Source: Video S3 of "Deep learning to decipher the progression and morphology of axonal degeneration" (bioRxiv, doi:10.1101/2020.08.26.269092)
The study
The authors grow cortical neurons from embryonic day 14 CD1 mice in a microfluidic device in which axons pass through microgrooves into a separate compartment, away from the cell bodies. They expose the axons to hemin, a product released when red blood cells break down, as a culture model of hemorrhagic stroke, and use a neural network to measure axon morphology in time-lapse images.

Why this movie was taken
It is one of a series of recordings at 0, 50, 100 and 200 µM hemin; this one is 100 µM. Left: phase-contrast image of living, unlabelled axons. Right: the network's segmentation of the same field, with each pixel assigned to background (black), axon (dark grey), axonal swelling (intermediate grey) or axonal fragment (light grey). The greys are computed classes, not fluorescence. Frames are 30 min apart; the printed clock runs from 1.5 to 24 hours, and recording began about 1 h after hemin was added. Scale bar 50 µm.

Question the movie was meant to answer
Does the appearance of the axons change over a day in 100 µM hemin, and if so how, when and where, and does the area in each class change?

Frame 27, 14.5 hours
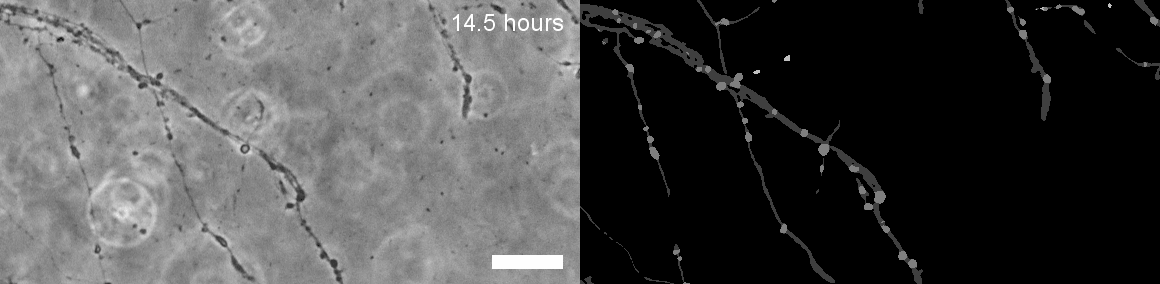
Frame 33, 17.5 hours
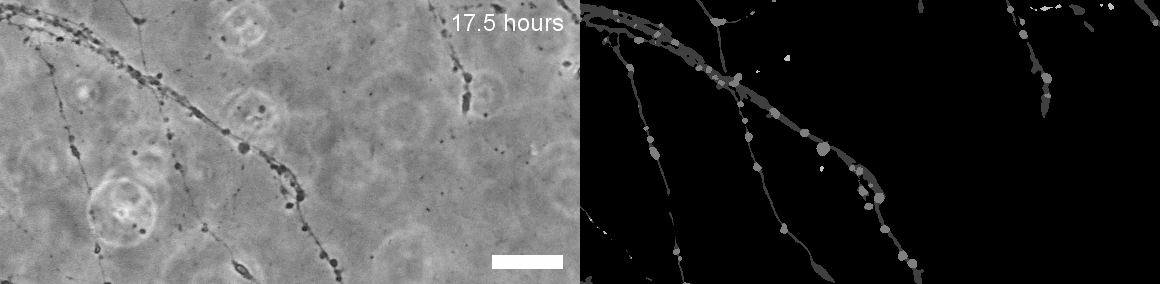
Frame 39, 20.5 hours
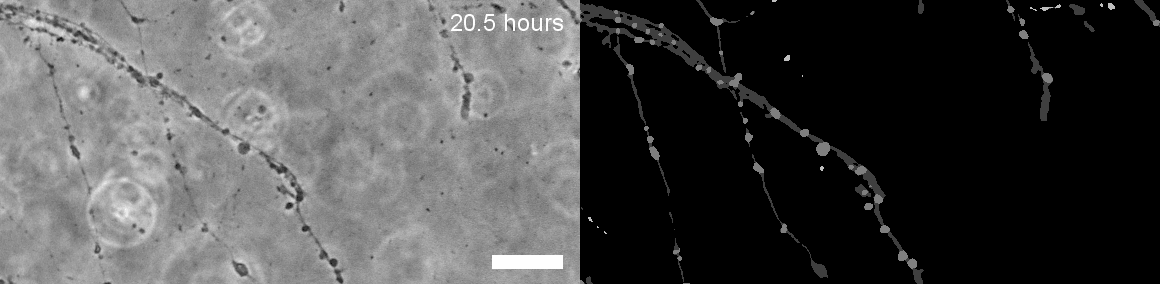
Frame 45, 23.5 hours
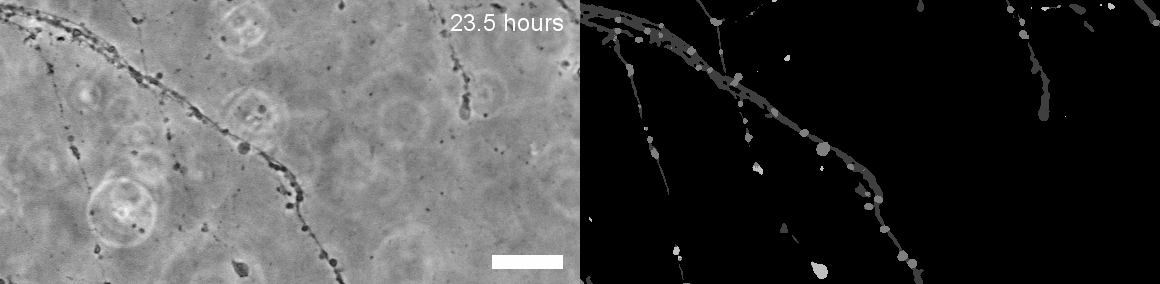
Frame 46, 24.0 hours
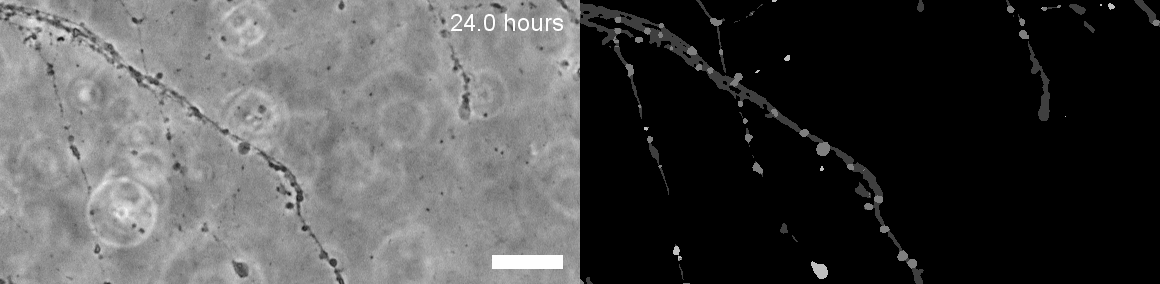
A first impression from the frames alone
After about 20 hours of near-stability, the left axon beads and becomes dotted within about an hour, just as dark bodies enter and cross it. Seen: from 1.5 to about 21 h the axon keeps the same large swellings in almost the same places on a continuous shaft. Between 21 and 22 h a dark body arrives at its root along the fascicle strand. At 22.5 h a new bead appears beyond the large distal swelling. At 23 h an elongated dark body lies on the proximal shaft. By 23.5 h the shaft is dotted and the feeding strand has become specks. Inference: this looks like a threshold event, unlike the stepwise loss of the middle axon, and the moving bodies may be cytoplasm expelled just before rupture. The distal bead appears before the root body enters the shaft, so a single wave running from root to tip does not explain it. A near-simultaneous pressure, calcium or contraction event along the whole axon is possible.

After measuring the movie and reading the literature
A quiet axon stirs briefly, then breaks up
In 100 µM hemin one thin axon that had kept its large swellings in place for about 20 hours showed dark lumps appearing and shifting for about an hour, after which part of its shaft lost material and a gap opened; this is one late example of break-up patterns that the authors already describe.

The cause of this event cannot be tested: the axons are unlabelled, frames are 30 min apart, and the movie ends within an hour of the break. The event itself is real. Change along the left axon stayed at 2.84 ± 0.51 until about 20.5 h, reached 11 in two intervals up to 23.5 h, then fell to 3.5. The same path moved sideways shows no comparable rise, and the dead axon next to it stayed quiet.

The feeding strand breaks at 21.5 h and gathers into a blob at the root by 22 h. At 22.5 h a bead appears beyond the large distal swelling and shifts 2.5 µm outward by 23 h, when an elongated body lies on the proximal shaft. By 23.5 h it is gone, the proximal shaft has lost about 40% of its dark material, the swelling above it has gained about 15%, and a gap has opened above the large swelling.

Parts of the first reading fail. The proximal shaft had darkened by half and the distal shaft faded by a third beforehand. The root body is still at the root when the other is on the shaft, so no crossing is shown. The dotting is partial. And a burst of change is not a sign of death: an untreated axon with a growth cone crawling along it scores the same ratio, 2.8.

The exact sequence, a quiet day and then bodies and a break, occurs in 1 of 8 traced hemin axons. In 3 of the other 7, bodies move, often for hours, then stop as the shaft thins or dots (S8, S2, and this movie's middle axon). S5's left axon fragments within one interval with no moving body, so bodies are not required. Three axons show no clear pattern, and neither of 2 untreated axons fragments although things move along them.

I conclude (about 75%) that this axon passed from slow change to rapid break-up. The paper already describes that transition and names the patterns; its figures show the field and the population, not this axon. The nearest account is the published version, where moving swellings halt before fragmentation; two-phase break-up with late calcium entry is known in injured axons. What is left is one axon whose bodies appear only at the end. Imaging many axons every 10-30 s with calcium and cytosolic labels would show whether that is general.

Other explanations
1. Bodies expelled just before rupture cause or announce it (first reader): 10% as a general cause. For: coincidence in this one axon. Against: S5's left axon fragments between 7.0 and 7.5 h without a moving body; untreated axons carry moving bodies or a growth cone without harm (0 of 2 fragment); in S8 and S2, bodies travel for hours before failure. Rupture itself is not visible.
2. Failure spreading from the feeding strand, which breaks first (f41-42): 35% as a contributor, compatible with the main reading. For: strand order. Against: the distal bead at f43 precedes the shaft body.
3. Near-simultaneous calcium, pressure or contraction event: untested here. Late calcium entry is known in other axons.
4. Gradual decline with no threshold: 15%. For: 15 h of shaft drift, only a 25% fall of the pale quarter. Against: the burst.
5. Focus, drift or contrast artefact: under 3%.

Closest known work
Nearest: PMC8534012 (opened at matching passages), the published version of the source. Transport degeneration: movement of swellings is halted, then granular break-up; granular degeneration: instant fragmentation. Same system and end state. Left as new: only that in one axon bodies appear in the last 1-2 h after a quiet day.
PMC7508847 (opened in part): injured sympathetic axons pass from a latent to a near-synchronous catastrophic phase, with calcium-rich spheroids that grow and rupture. Same two-phase course; different insult, and uses calcium dye and dextran.
PMC8612704 (opened in part): single sensory axons degenerate asynchronously; ATP loss, mitochondrial arrest, then calcium entry before fragmentation. Same single-axon abruptness; measures organelles and reporters, not swellings.
PMC11581001 (abstract only): several patterns of spheroid disappearance in zebrafish nerve injury.
PMC3373918 (abstract only): H2O2-induced spheroids and severing in cortical neurons, role of calcium.

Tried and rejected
Registration, sharpness and frame-difference checks: no artefact. Whole-field changed-pixel counts show no field-wide burst at f42-45 (225, 226, 200 against 98-471 elsewhere). A ring-like vacuole opens in the fascicle in the same frames; one coincidence, not used. Uniform burst/before ratio across axons: 2.8 here, 2.6 middle axon, 1.9 S5 left and S2 middle, 1.3 S8 and S2 diagonal, undefined for three whose maximum is in the first window (S5 right, S4 right, S1 main), and 2.8 in untreated S1 thin: rejected as a marker of degeneration. The pale-quarter drop detects S5's left break (18.7 of 21.9) but also gives 3.8 of 21.2 in an untreated axon, so this axon's 4.2 of 16.9 is weak alone; its largest drop in S8 falls at 3.5 h, not at the visible dotting. SD scores for S8 and S2 in a check used post-event baselines and are not compared.

